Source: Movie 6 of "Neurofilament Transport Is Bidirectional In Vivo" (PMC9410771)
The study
The authors examine how neurofilaments, the space-filling cytoskeletal polymers of axons, are transported in myelinated axons of nerves dissected from mice of different ages. They fluorescently mark the neurofilaments in a short stretch of axon and measure fluorescence in that stretch and in the regions flanking it over time ("pulse-spread" method).

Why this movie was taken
It is the 16-week example in an age series (2, 4, 8 and 16 weeks). A tibial nerve from a male hThy1-paGFP-NFM heterozygous mouse was desheathed and kept at 37°C in flowing oxygenated saline, with no inhibitor. Neurons express neurofilament protein M tagged with photoactivatable GFP; 405 nm light switched it on in a 40 µm long window across several axons. Single spinning disk confocal view, greyscale: bright is activated paGFP-NFM; single filaments cannot be resolved. The bright horizontal bands are the activated axon segments. Proximal (towards the cell body) is left, distal is right. One frame every 30 s for 30 min; clock in min:s, with 00:00 being 1 min after activation. No scale bar; the activated length gives the scale. Repeated imaging can bleach paGFP.

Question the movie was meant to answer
What happens over time to the fluorescence within the activated segments, at their two ends and in the flanking axon at this age?

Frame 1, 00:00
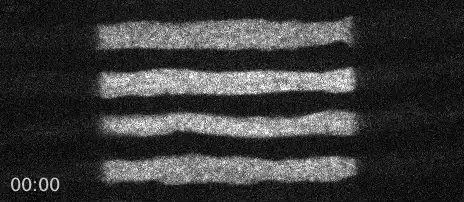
These four myelinated axons from a 16-week tibial nerve are packed with neurofilaments, long flexible polymers built from several subunit proteins including NFM. They fill the axoplasm and set axon calibre, which helps determine conduction speed. In other work, individual filaments ride microtubule tracks, pulled anterogradely by kinesin-1 and retrogradely by dynein. They move in short, fast bouts separated by long pauses, so the population drifts slowly, with a net bias toward the axon tip.

One minute after activation, the marked population still sits essentially where it was switched on. The paGFP-NFM signal fills each axon's width fairly evenly, as expected of a space-filling network, and drops steeply at both ends of the 40 µm window. The flanks are nearly dark because their neurofilaments carry unactivated tag. Faint signal already lies beyond the ends, most just distal to the third axon from the top, so later haze must be judged as a gain over this start. The dark gaps between axons are probably mostly myelin and extracellular space. Brightness differs between axons, perhaps through expression, filament density or focal depth.

Filaments leaving should now dim the window and brighten the flanks, with more signal distally if anterograde movement dominates; unmarked filaments entering would stay invisible. Bleaching could also dim the window, but would not light up the flanks, so the flanks are the more telling evidence of transport.

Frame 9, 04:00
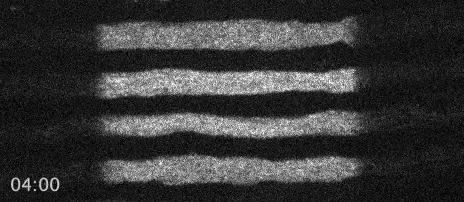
A small share of the marked neurofilaments has begun to leave the window at both ends, while most remain within it. The paGFP-NFM signal now tapers a micron or so past where it ended, and faint haze lies beyond. Only the third axon from the top appears to favour its distal side; in the other three the gains are small and not consistently larger distally, so no anterograde bias can be read yet. The axons' contours stay in place, so sliding of the nerve is an unlikely cause.

The first filaments out are probably those that began near or across the boundary. Filaments in a fast bout could travel farther, but would be spread too thinly to stand out.

The window has lost about 8% of its signal, along its whole length but somewhat more in the outermost few microns. Departing filaments should deplete the ends first, so part of that extra loss is probably transport, while bleaching could explain much of the loss elsewhere.

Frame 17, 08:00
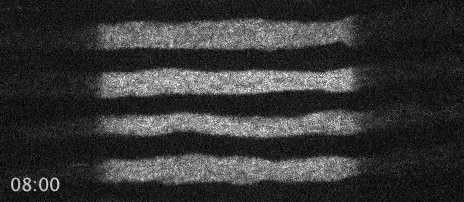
The marked neurofilaments keep leaking out of the window slowly and at both ends, while most stay where they were activated. Distally, the paGFP-NFM haze has strengthened most in the third axon from the top, where the gain just past the edge is about twice that on its proximal side and faint signal can be followed for more than 10 µm. In the other three axons proximal haze has grown about as much as distal haze, or more, so some filaments must be moving retrogradely.

The window edges blur but do not shift along the axon. A network sliding as one would carry both edges distally, so this pattern fits filaments moving independently, with most paused at any moment.

The window has now lost about 14% of its signal, most in the third axon, which also gains most in its flanks, as departure would predict. Within each axon the outermost microns have lost about 20%, against 14% at the centre. Bleaching probably accounts for much of the shared loss.

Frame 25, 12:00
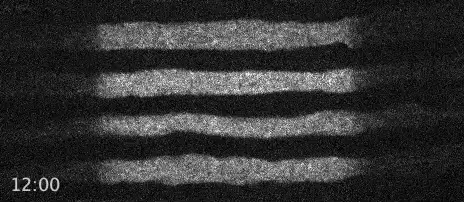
The marked neurofilaments continue their two-way leak, but the haze beside the window brightens less than in the previous four minutes. Beyond the third axon's distal edge the near haze has levelled off, while the other axons still gain a little. The top axon exports too: its proximal haze is now about as strong a gain as its neighbours', and its distal haze is weaker. In other work, filaments already cycling on microtubule tracks leave first and long-paused ones follow slowly (PMC10035772). That could explain the slowing, but bleaching would also flatten the gain.

The sharp survival of the window says that most of the tag is built into polymer. Freely soluble protein of this size would probably have spread across 40 µm within minutes. Modelling of adult tibial axons gives bouts of about 5 s, at an assumed 0.5 µm/s (PMC10035772), so one bout covers only 2 to 3 µm and long pauses limit the spread.

The window dims further, by roughly 24 to 30% near its ends and about 20% at its centre. The extra end loss points to departure, and the central loss, 20 µm from either exit, mainly to bleaching.

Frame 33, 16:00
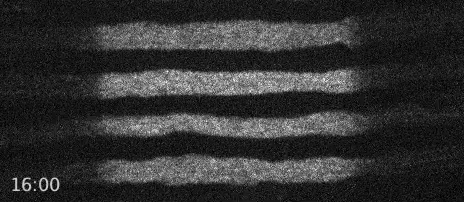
The marked neurofilaments keep trickling out in both directions, and most remain where they were activated. Distally, the third axon's faint paGFP-NFM haze follows its course almost to the edge of view, roughly 15 µm out, though its near part is no longer brightening, and the fourth axon's thin tail is slightly easier to see. Proximally, the third axon's edge has softened over about 4 µm and its faint haze reaches roughly 10 µm toward the cell body. Weaker proximal haze lies beside the other three.

Net anterograde drift alone could not carry tag proximally, so the proximal signal supports some retrograde movement. A small soluble pool could contribute haze on both sides, but it would probably have dispersed early rather than keep building up. This movie has no inhibitor, so it cannot show that motors drive the spread.

The window has lost just over a quarter of its signal at the centre and about a third in the outermost microns, with no hollow in its middle. Bleaching remains a likely cause of the shared loss, and it would also make the flank gain look smaller than it is.

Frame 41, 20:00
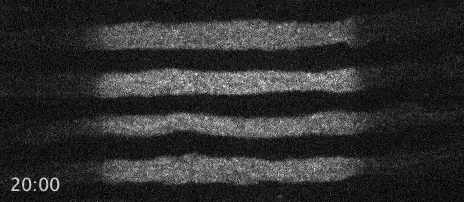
The marked neurofilaments continue to leave slowly through both ends, and the overall pattern has changed little. In the third axon the proximal paGFP-NFM haze has grown until its gain matches the distal one: it can be followed for at least 10 µm toward the cell body, while the distal tail still reaches about 15 µm. Having both tails in one axon strengthens the case for independent filaments moving in opposite directions. Distal haze beyond the second and fourth axons persists without obvious gain.

The window edges soften but their midpoints stay within about 0.4 µm of where they began. A network sliding as one at 0.5 mm/day, within the slow-transport range, would have moved them about 7 µm, so that is excluded. The net rate estimated for adult tibial axons in other work is only 0.06 mm/day (PMC10035772), under 1 µm in this time, so a drift that slow is hard to test here. The softening of both ends argues better against sliding.

The third axon has lost the largest share of its window signal, about 38% against 32 to 34% in the others, in keeping with its stronger flank haze.

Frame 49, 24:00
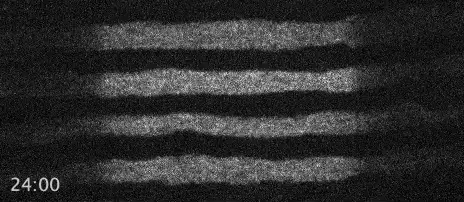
The marked neurofilaments continue their slow exit at both ends, with little change since 20:00. All four axons carry paGFP-NFM haze on both sides. The third keeps the strongest tails, the second and fourth keep faint distal haze over 10 µm or so, and the top axon keeps weak distal haze beside a clearer proximal one, so it too exports filaments.

The axons keep their calibre as marked filaments leave, as expected if unmarked ones enter from the flanks to replace them. This is weak evidence, because so few have left that even an unreplaced loss would hardly alter the width.

The windows dim a little more along their whole length, still most at the ends, with bleaching a likely contributor. The haze just past the edges now holds roughly steady although bleaching should be lowering it. That favours continuing supply from the window, but its rate, and any effect of age, needs measurement and comparison with the other ages.

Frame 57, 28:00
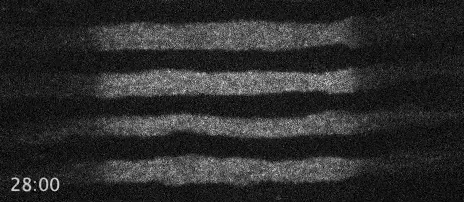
The marked neurofilaments are still leaving slowly at both ends, with little change over these four minutes. The third axon's proximal haze has kept strengthening, so its gain is now at least as large as the distal gain, and faint paGFP-NFM signal can be followed beyond 10 µm on both sides. An early distal lead has therefore not been kept. The top axon's distal haze follows that axon's course, and faint tails beyond the second and fourth axons persist.

The tails are long but dim beside a window that stays bright. That would fit a minority of filaments travelling many microns in repeated bouts and then pausing in the flanks, while most barely move. Tail lengths are minimum estimates, because the axons may curve out of the focal plane and the farthest signal is close to background.

The midpoints of the window edges still have not visibly shifted distally, while both ends have softened, which again argues against the network sliding as one. The further dimming still cannot separate departure from bleaching at the centre.

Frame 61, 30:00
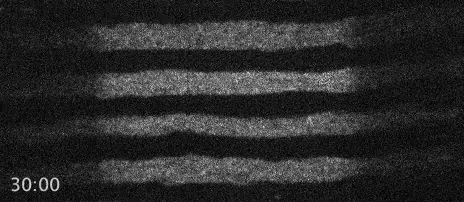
The marked neurofilaments show no new behaviour in these last two minutes: a minority has spread into the flanks, and most still sit where they were activated half an hour ago. Faint paGFP-NFM tails persist on both sides of all four axons, strongest in the third; the top axon's distal one is the weakest.

Over the whole movie, the window falls to about 55% of its starting signal, more in its outermost microns than at its centre, its ends soften without their midpoints shifting, and signal builds up on both sides. This fits independent filaments that mostly pause and sometimes move either way along microtubules, rather than a network sliding as one. Measured from 00:00, the distal and proximal gains end up about equal, so these four axons do not show a clear net bias. Other work puts it at only about 60% anterograde to 40% retrograde in mouse tibial nerve (PMC10035772), which would be easy to miss here.

One age cannot show whether transport changes with maturation; that requires bleach-corrected comparison with 2, 4 and 8 weeks.

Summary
Neurofilaments fill these myelinated axons and help set their calibre. In other work, motors move them along microtubules in short, fast bouts in both directions, separated by long pauses. At 00:00, one minute after activation, paGFP-NFM marks a steep-edged 40 µm population in each of four axons. By 04:00 to 08:00, a small share of the marked filaments has spread past both ends; only the third axon from the top shows a clear distal lead. Its tails reach roughly 15 µm distally and 10 µm proximally by 16:00, and by 20:00 its proximal gain has caught up. Fainter haze develops on both sides of the other axons, weakest distally in the top one. Haze just past the edges grows fastest in the first 8 to 12 minutes. At 30:00 most of the remaining signal still lies within the original window, which has fallen to about 55%, more at its ends than its centre, without its edges visibly shifting. This fits mostly paused filaments, with a minority moving independently both ways. The movie does not resolve single filaments or test which motors act.

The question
Partly answered. At 16 weeks, fluorescence within the activated segments falls to 50 to 57% in 30 min. The outermost microns lose somewhat more (to about 47%) than the centre (about 57%), and the ends soften but their midpoints stay in place. The flanks gain faint, lengthening haze on both sides, so the marked neurofilaments spread bidirectionally. Gains over the 00:00 level end up about equal proximally and distally, so no net anterograde bias is evident by eye; the 60 to 40 split reported for tibial nerve (PMC10035772) would be hard to see in four axons. Comparing 00:00 with 08:00 shows the third axon's early distal lead, and 16:00 to 30:00 shows the two-sided spread. The share of window loss due to departure, the net velocity and the bias need bleach-corrected measurement. One age cannot show an age effect.

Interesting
1. The thinnest axon, the third (about 2.9 µm wide against 3.4 to 4.0 µm), shows the strongest tails and loses the most window signal. Mobility might vary with calibre, microtubule density or distance from a node. Confidence is low: there are only four axons, and focus or expression could contribute. Test by measuring bleach-corrected spread against calibre and node position in many axons, then counting microtubules by electron microscopy.

2. The haze beside the window grows quickly and then nearly levels off. Filaments already cycling on tracks may leave first while long-paused ones follow slowly, as the two-phase escape in adult tibial axons suggests (PMC10035772), but bleaching also flattens the curve. Confidence is moderate. Test by fitting bleach-corrected flank profiles to stop-and-go models. Motor inhibition or ATP depletion is a needed control, because the paper's single glycolysis-inhibited movie, at 8 weeks, still shows some end softening and flank gain.

3. The windows dim even at their centres, far from either exit. The glycolysis-inhibited movie dims at its centre by a similar share, which suggests that bleaching is the main cause, with long-range departures adding a little. Confidence is moderate, because inhibition may be incomplete and imaging may differ between movies. Test by varying the imaging interval, and by activating much longer windows whose centres should lose few filaments.

